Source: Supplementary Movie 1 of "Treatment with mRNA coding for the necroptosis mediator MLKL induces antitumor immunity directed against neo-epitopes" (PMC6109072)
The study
The authors deliver in vitro transcribed mRNA into tumour cells, in culture and in mouse tumours, and test what it does to the cells and to tumour growth. The mRNA codes for MLKL, a protein known from the necroptosis pathway, or for tBid, known from the apoptosis pathway; luciferase mRNA and saline are controls.

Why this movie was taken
It is part of the in vitro description of cells given each mRNA. Mouse B16 melanoma cells (called B16-OVA in the related figure) received MLKL mRNA just before imaging; the companion movie shows tBid mRNA. Single panel, greyscale transmitted-light view with a relief-like (DIC-type) appearance, on a confocal microscope with a 40x oil objective; no fluorescent marker is shown. The printed clock runs from 0 to 1740 min over 117 frames, so about 15 min per frame (the methods say 30 min). Scale bar 10 µm.

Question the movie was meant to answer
Do the shape, size and surface of the cells change after transfection with MLKL mRNA, and if so how and when?

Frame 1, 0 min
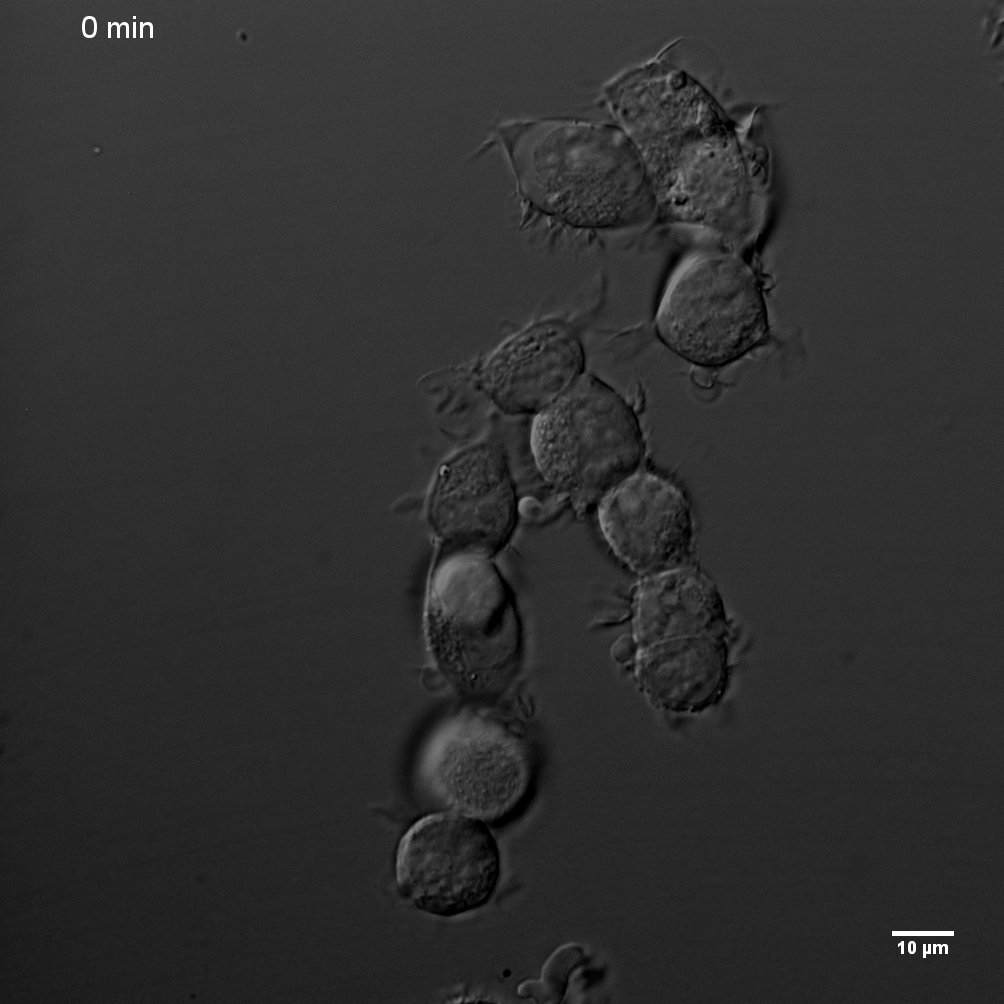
These mouse melanoma cells have just received MLKL mRNA, which their ribosomes must translate before any protein can act. In natural necroptosis, RIPK3 phosphorylates MLKL, which oligomerises, binds phosphoinositides at the inner face of the plasma membrane and makes it leaky; sodium and water then enter, and the cell swells and bursts. Melanoma cells often lose RIPK3 (PMC4650439, in human lines), and B16 may too, so the experiment probably tests whether abundant MLKL alone can overwhelm the membrane. Apoptosis, by contrast, typically shrinks and fragments cells.

At time zero most cells still look intact. They form short chains, each body roughly 13-20 µm across, with granular, organelle-filled cytoplasm and sharp borders, so volume control and the cortex appear to be holding. Thin spikes and veils, probably filopodia, retraction fibres and small ruffles, link them to the substrate and neighbours; many are rounded and poorly spread, perhaps from recent plating or handling. The lowest pair in the right-hand chain meets at a flat boundary, possibly after division.

A few rounded protrusions and a smooth dome over one left-chain cell (a bleb, vacuole or overlying cell) are already present, too early to credit to new MLKL. They set the baseline for later swelling.

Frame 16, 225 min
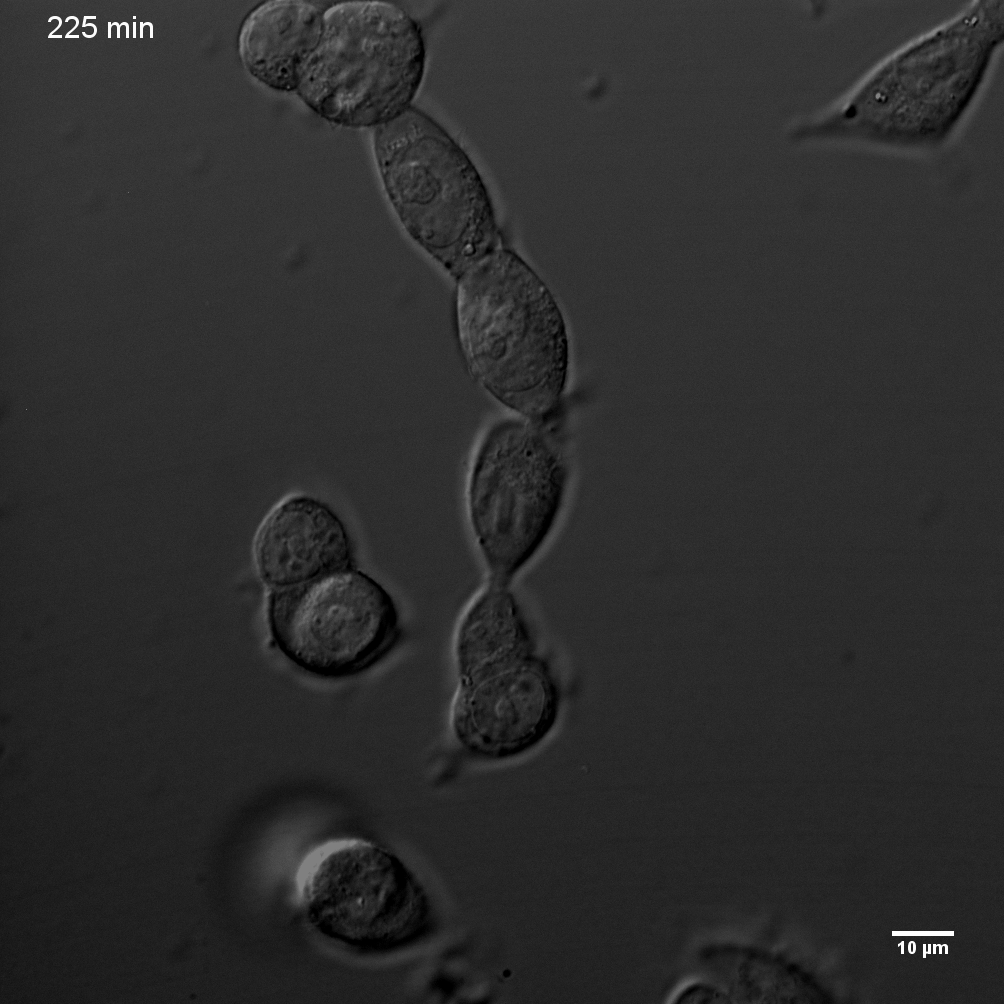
Most of these cells are still alive and moving almost four hours after transfection, with no general swelling or bursting. Actin and adhesion remodelling has reshaped the clusters: rounded cells spread into spindles and polygons, and by 180 min cells of the upper group had lined up with the right chain. Clear nuclei and nucleoli suggest flatter bodies and still-organised interiors. MLKL is probably being translated by now, but nothing here reports its level or oligomerisation.

The first hints of change are at the surface. Spikes, still plentiful at 150 min, are sparse by 225 min, leaving smoother, rounder outlines; cortical or adhesion changes could explain this, as could a focal shift away from the substrate. One rounded cell at the lower end of the left chain bulged at 180 min, then left focus, so its fate is unknown.

The earlier dome now looks less like a bleb or vacuole: its persistent, nucleolus-like interior favours an overlying or engulfed cell.

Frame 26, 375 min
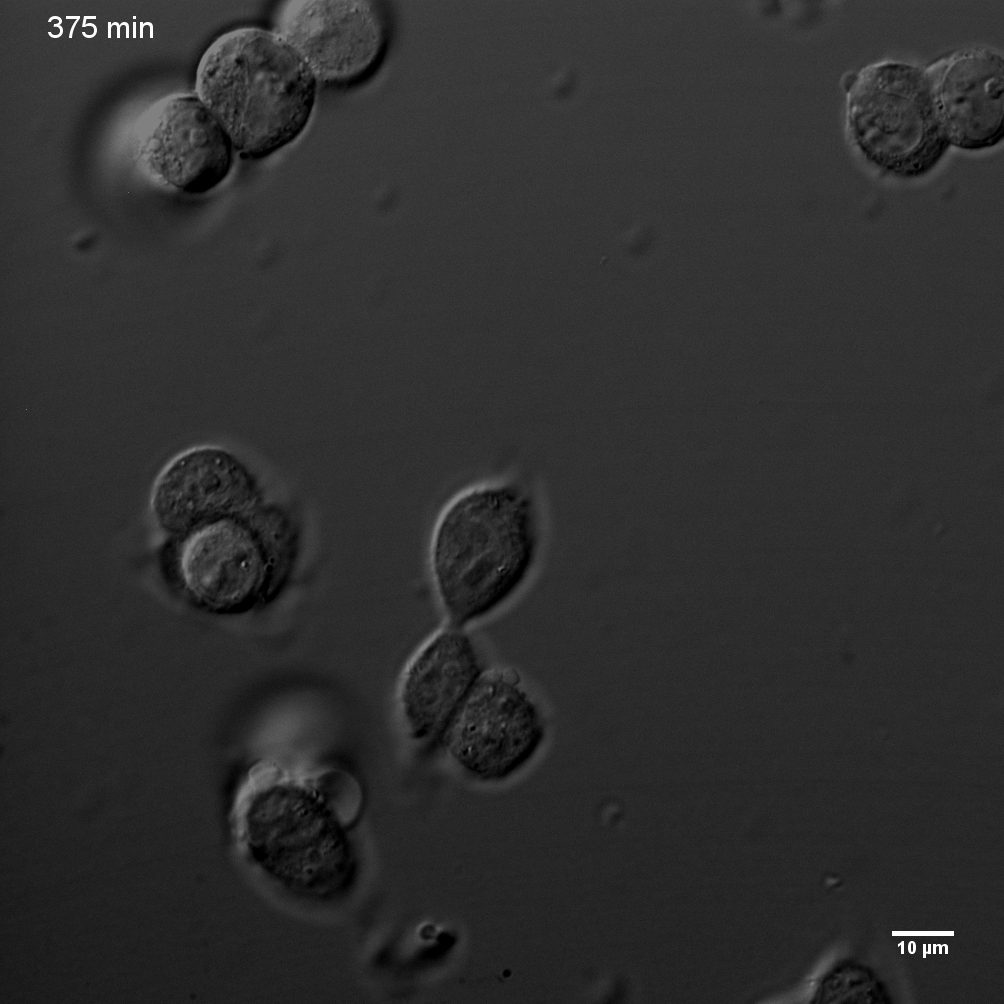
Surface blebbing now becomes recurrent, but which cell owns it is unclear. From about 270 min, smooth, organelle-free bubbles up to about 8 µm appear where the lowest left cell meets the raised cells sitting partly on it, and they change place from frame to frame (330, 345, 375 min). Membrane has probably come off the actin cortex, filled with fluid and been pulled back repeatedly. A neighbour raised there had already bulged at 180 min, so it may be the source. MLKL leakage would favour blebs, but actomyosin pressure or early apoptosis could too. The lowest cell's main body stays compact and granular, so neither whole-cell swelling nor rupture is evident. Smaller blebs also appear on the lowest right-chain cell.

The upper chain parts from its neighbours by 240 min and its cells round into a cluster; spindles elsewhere shorten later. Contractility with weakened adhesion fits, and does not require MLKL.

In the left group, the dome is a whole cell sitting on or inside its neighbour. A straight, needle-thin bar about 5 µm long crosses it at 330-345 min. A metaphase plate should be thicker, and by 360 min a round nuclear outline is traceable with no daughter cells, so a rod-like inclusion or nuclear fold is likelier than mitosis. Spikes return meanwhile, so their scarcity at 225 min was not a lasting change.

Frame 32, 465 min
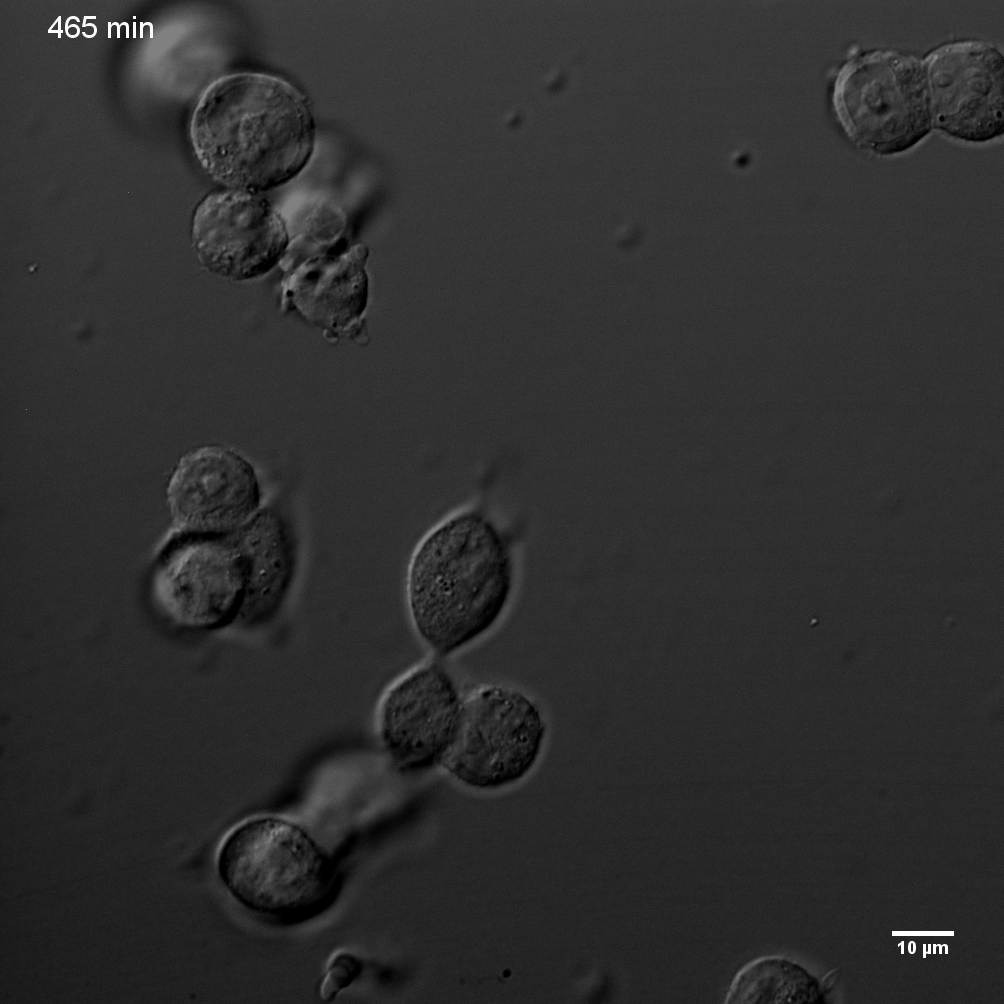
One upper-cluster cell blebs violently, but a single cell's surface activity is not clear evidence of MLKL injury. It stays round and raised above its neighbours until 435 min, then by 450 min elongates with blebs crowded at both ends; by 465 min knobbly lobes lie along that axis, only one of them in focus. Its cortex is probably contracting hard and losing its grip on the membrane at the ends. In other dividing cells, blebs at the poles release pressure as the actomyosin ring squeezes the middle, but no furrow or chromosomes are resolved here, so division is only one possibility. Apoptotic fragmentation could also look like this.

The bubbles around the lowest left position persist to about 405 min and are gone by 435 min, leaving a smooth, rounded cell, and the right-chain blebs are gone too. If these are the same cells, their cortex rebuilt beneath the membrane, though a neighbour passing overhead makes the left cell's identity uncertain.

Elsewhere cells keep their borders and size, with no swelling or rupture. The left "dome" cell slides sideways, favouring perching over engulfment.

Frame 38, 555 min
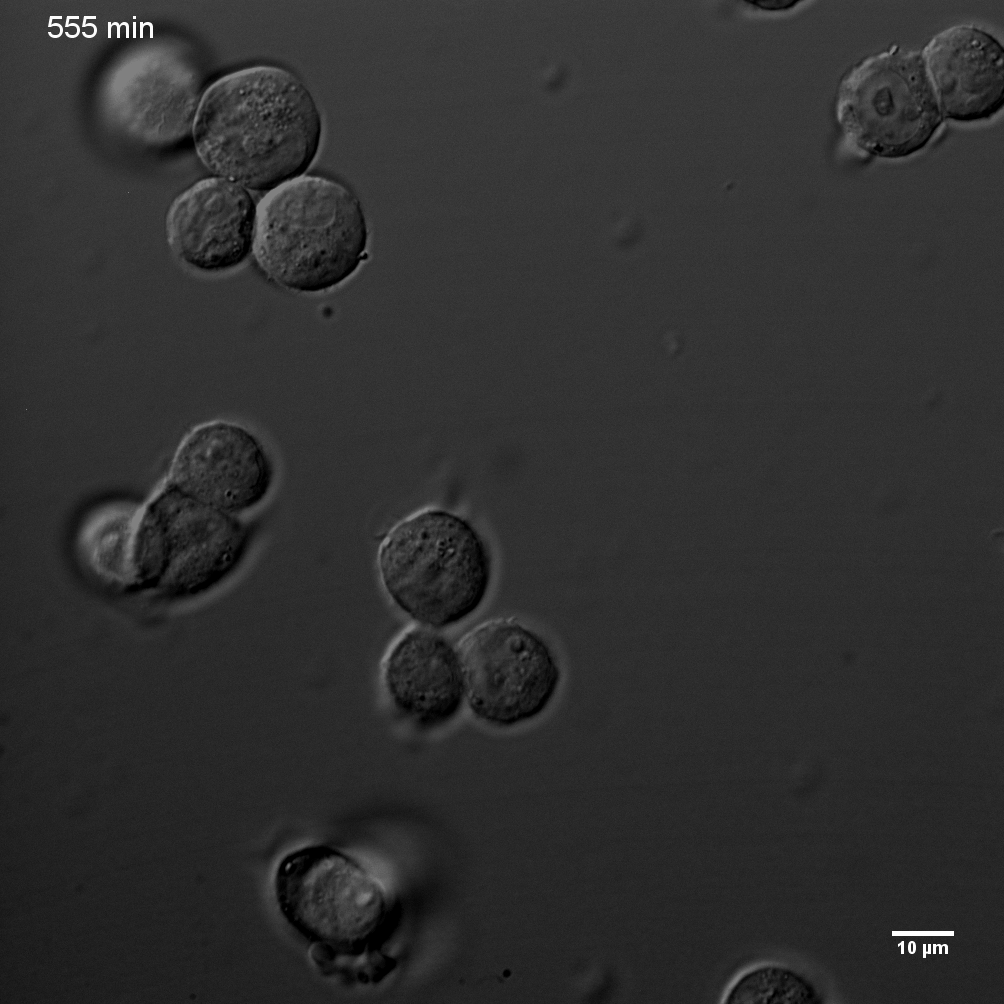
The violently blebbing upper-cluster cell recovers, so its blebbing was neither rupture nor apoptotic fragmentation. At 480 min blebs still cluster at both ends of a rounded body and at 495 min they draw in around it; by 510 min a single smooth, round cell about 18 µm across sits there and keeps a sharp edge. Its cortex has probably re-formed beneath the membrane and pulled the blebs back within one or two frames. Only one cell emerges, so either it never divided or a furrow regressed, leaving a binucleate cell; a second daughter out of focus cannot be excluded.

Smaller blebs on the right trio (495-510 min) subside, while the far upper-right cell blebs again at 525 and 555 min with smoother frames between, so membrane-cortex attachment still fails and repairs locally. The right trio's spindle cell rounds up, suggesting weaker adhesion or higher cortical tension, without obvious swelling. The left "dome" cell moves to its neighbour's flank by 525 min but still overlaps it, confirming perching. Bubbles beside the lowest cell at 555 min could be new blebs or the drifting debris seen nearby earlier.

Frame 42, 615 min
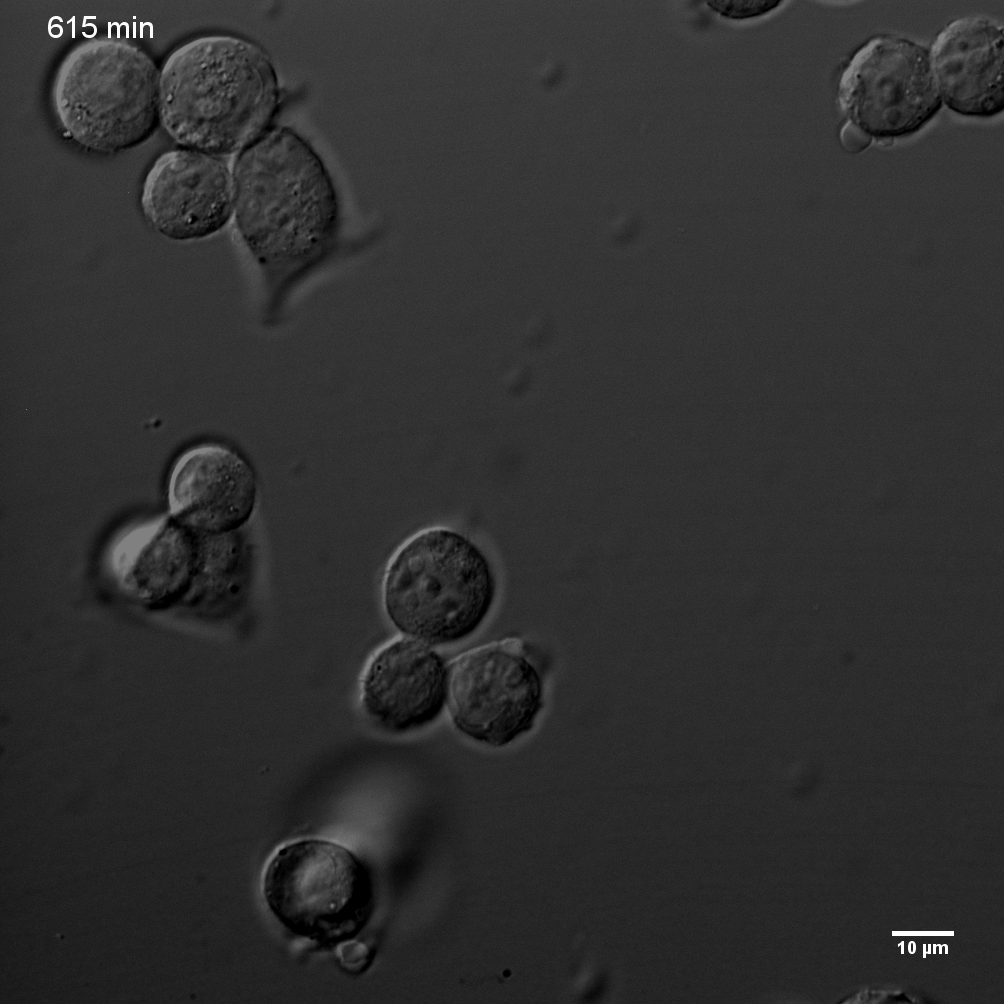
These cells still combine membrane blebbing with active spreading, so ten hours after transfection they are not collectively losing volume control. The small upper-cluster cell pushes out blebs from 570 min, including two round ones about 5 µm wide at 600 min, yet is smooth and no larger by 615 min. Cortex has probably re-formed inside the blebs and retracted them. Its larger neighbour elongates from about 585 min and extends tapered protrusions, and the lower left-group cell spreads a thin skirt. Both changes suggest working actin assembly and adhesion.

The upper-right cell blebs again, with one bubble about 5 µm wide remaining. Repeated blebbing could reflect mild MLKL leakage, but ordinary cortical contractility remains sufficient. The lowest cell tapers at 585 min, with a round granular body about 12 µm wide against it, then rounds again; whether that body is a neighbour or part of the cell is unclear. The bubbles move with it, favouring attached blebs or fragments over free debris. The left perched cell still overlaps its neighbour.

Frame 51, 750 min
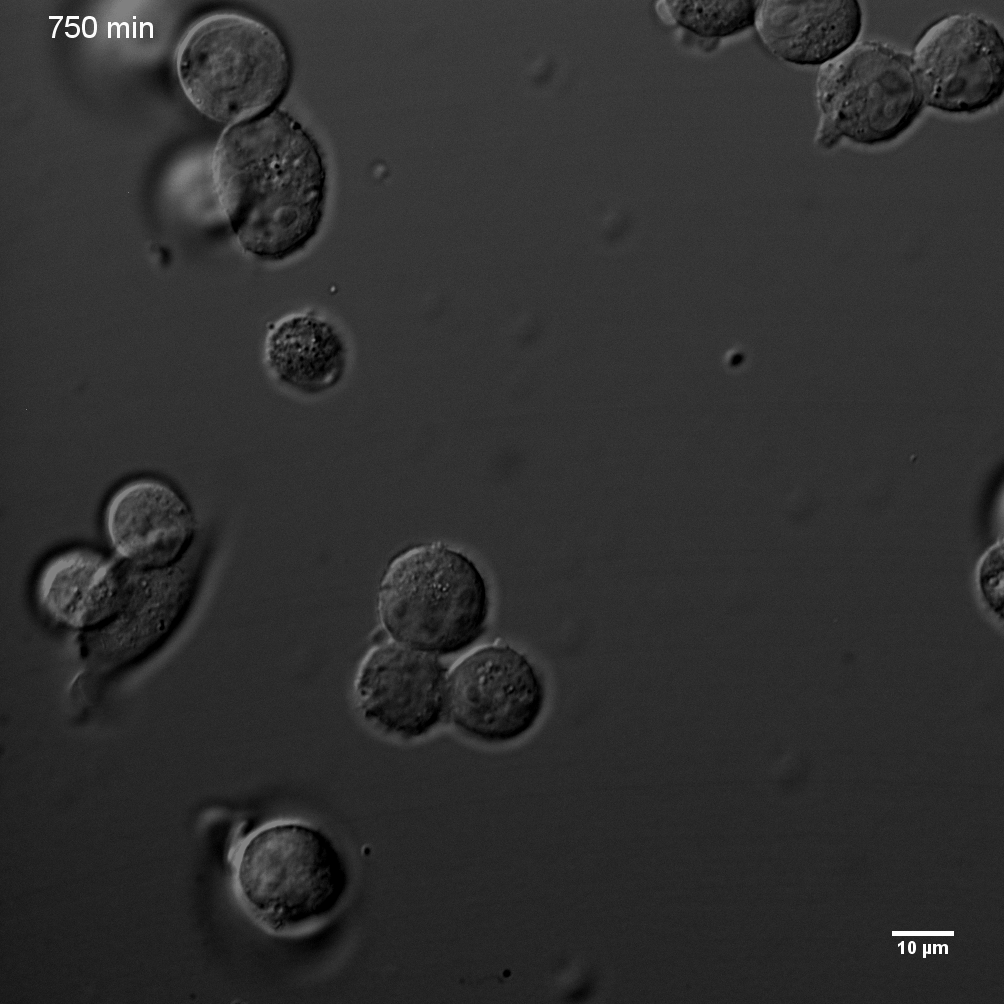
Twelve and a half hours after transfection, most of these melanoma cells still hold their volume and reshape actively. The lower left-group cell stays spread as a flat skirt until about 690 min, draws in at 705 min, then stretches into a tapered spindle roughly 30 µm long by 750 min, which requires working actin assembly and adhesion. The spread upper-cluster cell does the opposite: still tapered at 735 min, it is a smooth oval one frame later, probably because adhesions released and its cortex contracted. Its small partner leaves focus, perhaps lifting off.

Blebs on the right trio come and go, up to about 5 µm at 660-675 min. The upper-right cell also smooths and roughens in turn, with a small pointed projection at 750 min. Membrane-cortex repair therefore continues, without clear swelling.

The likeliest injured cell is a newcomer that enters beside the upper cluster at 645 min. It is small (about 12 µm), dark, rough and densely granular, with at most small surface bumps, and it moves steadily as if drifting. Shrinkage favours apoptosis or an already dead cell over necroptotic swelling, but its onset was not seen and MLKL cannot be assigned as the cause.

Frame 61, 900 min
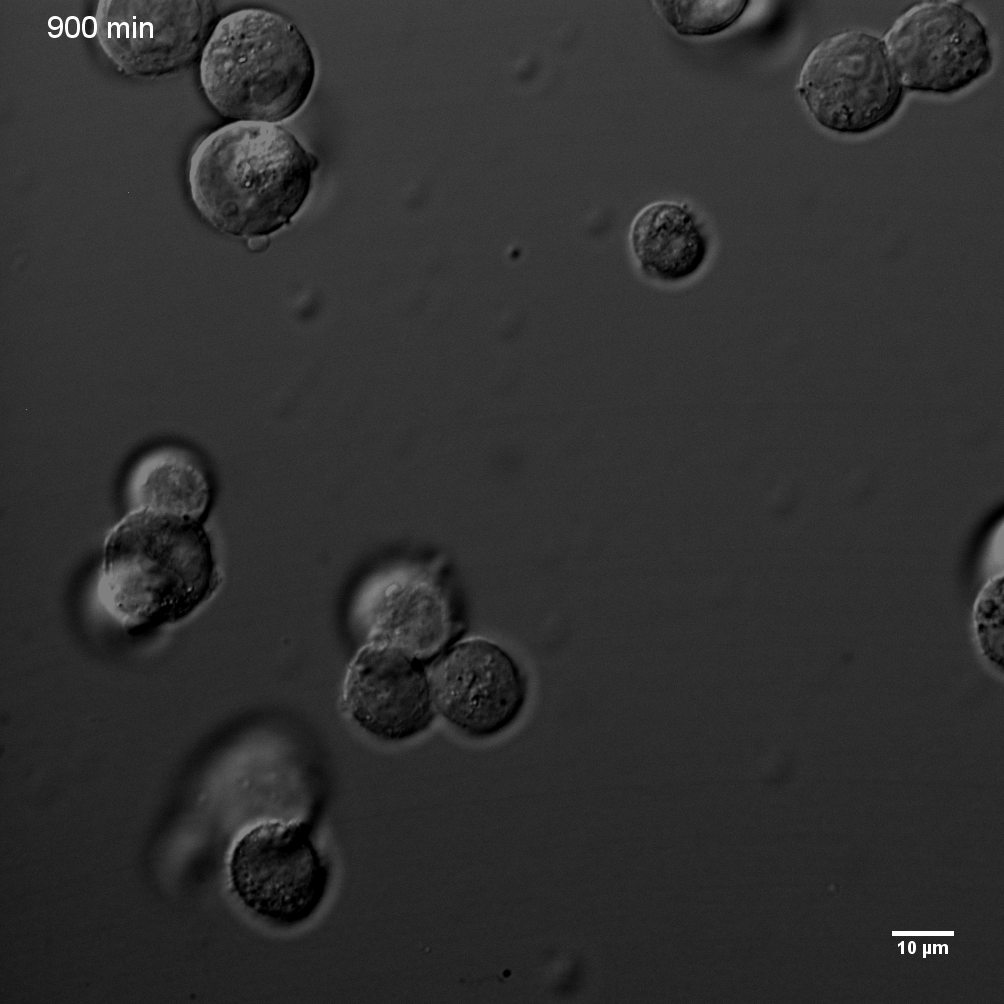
Most of these cells are now rounding up, and none clearly loses volume control. The left-group spindle keeps its taper until 795 min, pulls into a much rounder body by 810 min with thin fibres trailing behind, and is nearly round by 900 min, probably as adhesions release and cortical tension draws it in. The oval upper-cluster cell becomes round and carries small blebs, without clear swelling. The upper cell of the right trio leaves focus.

Beside the lowest cell, a cluster of bubbles persists to 855 min, and by 900 min a faint, smooth, out-of-focus body roughly 25 µm across lies on that side. Membrane lifting off the lowest cell would look like this if MLKL let in sodium and water. But a raised, blurred companion has hung beside this cell since the start and was already visible here at 840 min, so the companion coming closer to focus is the likelier reading, and blur exaggerates its size. The lowest cell itself stays compact, dark and granular, indented where the two touch. Rupture is not seen.

The small dark cell travels about 60 µm without fragmenting, consistent with drift.

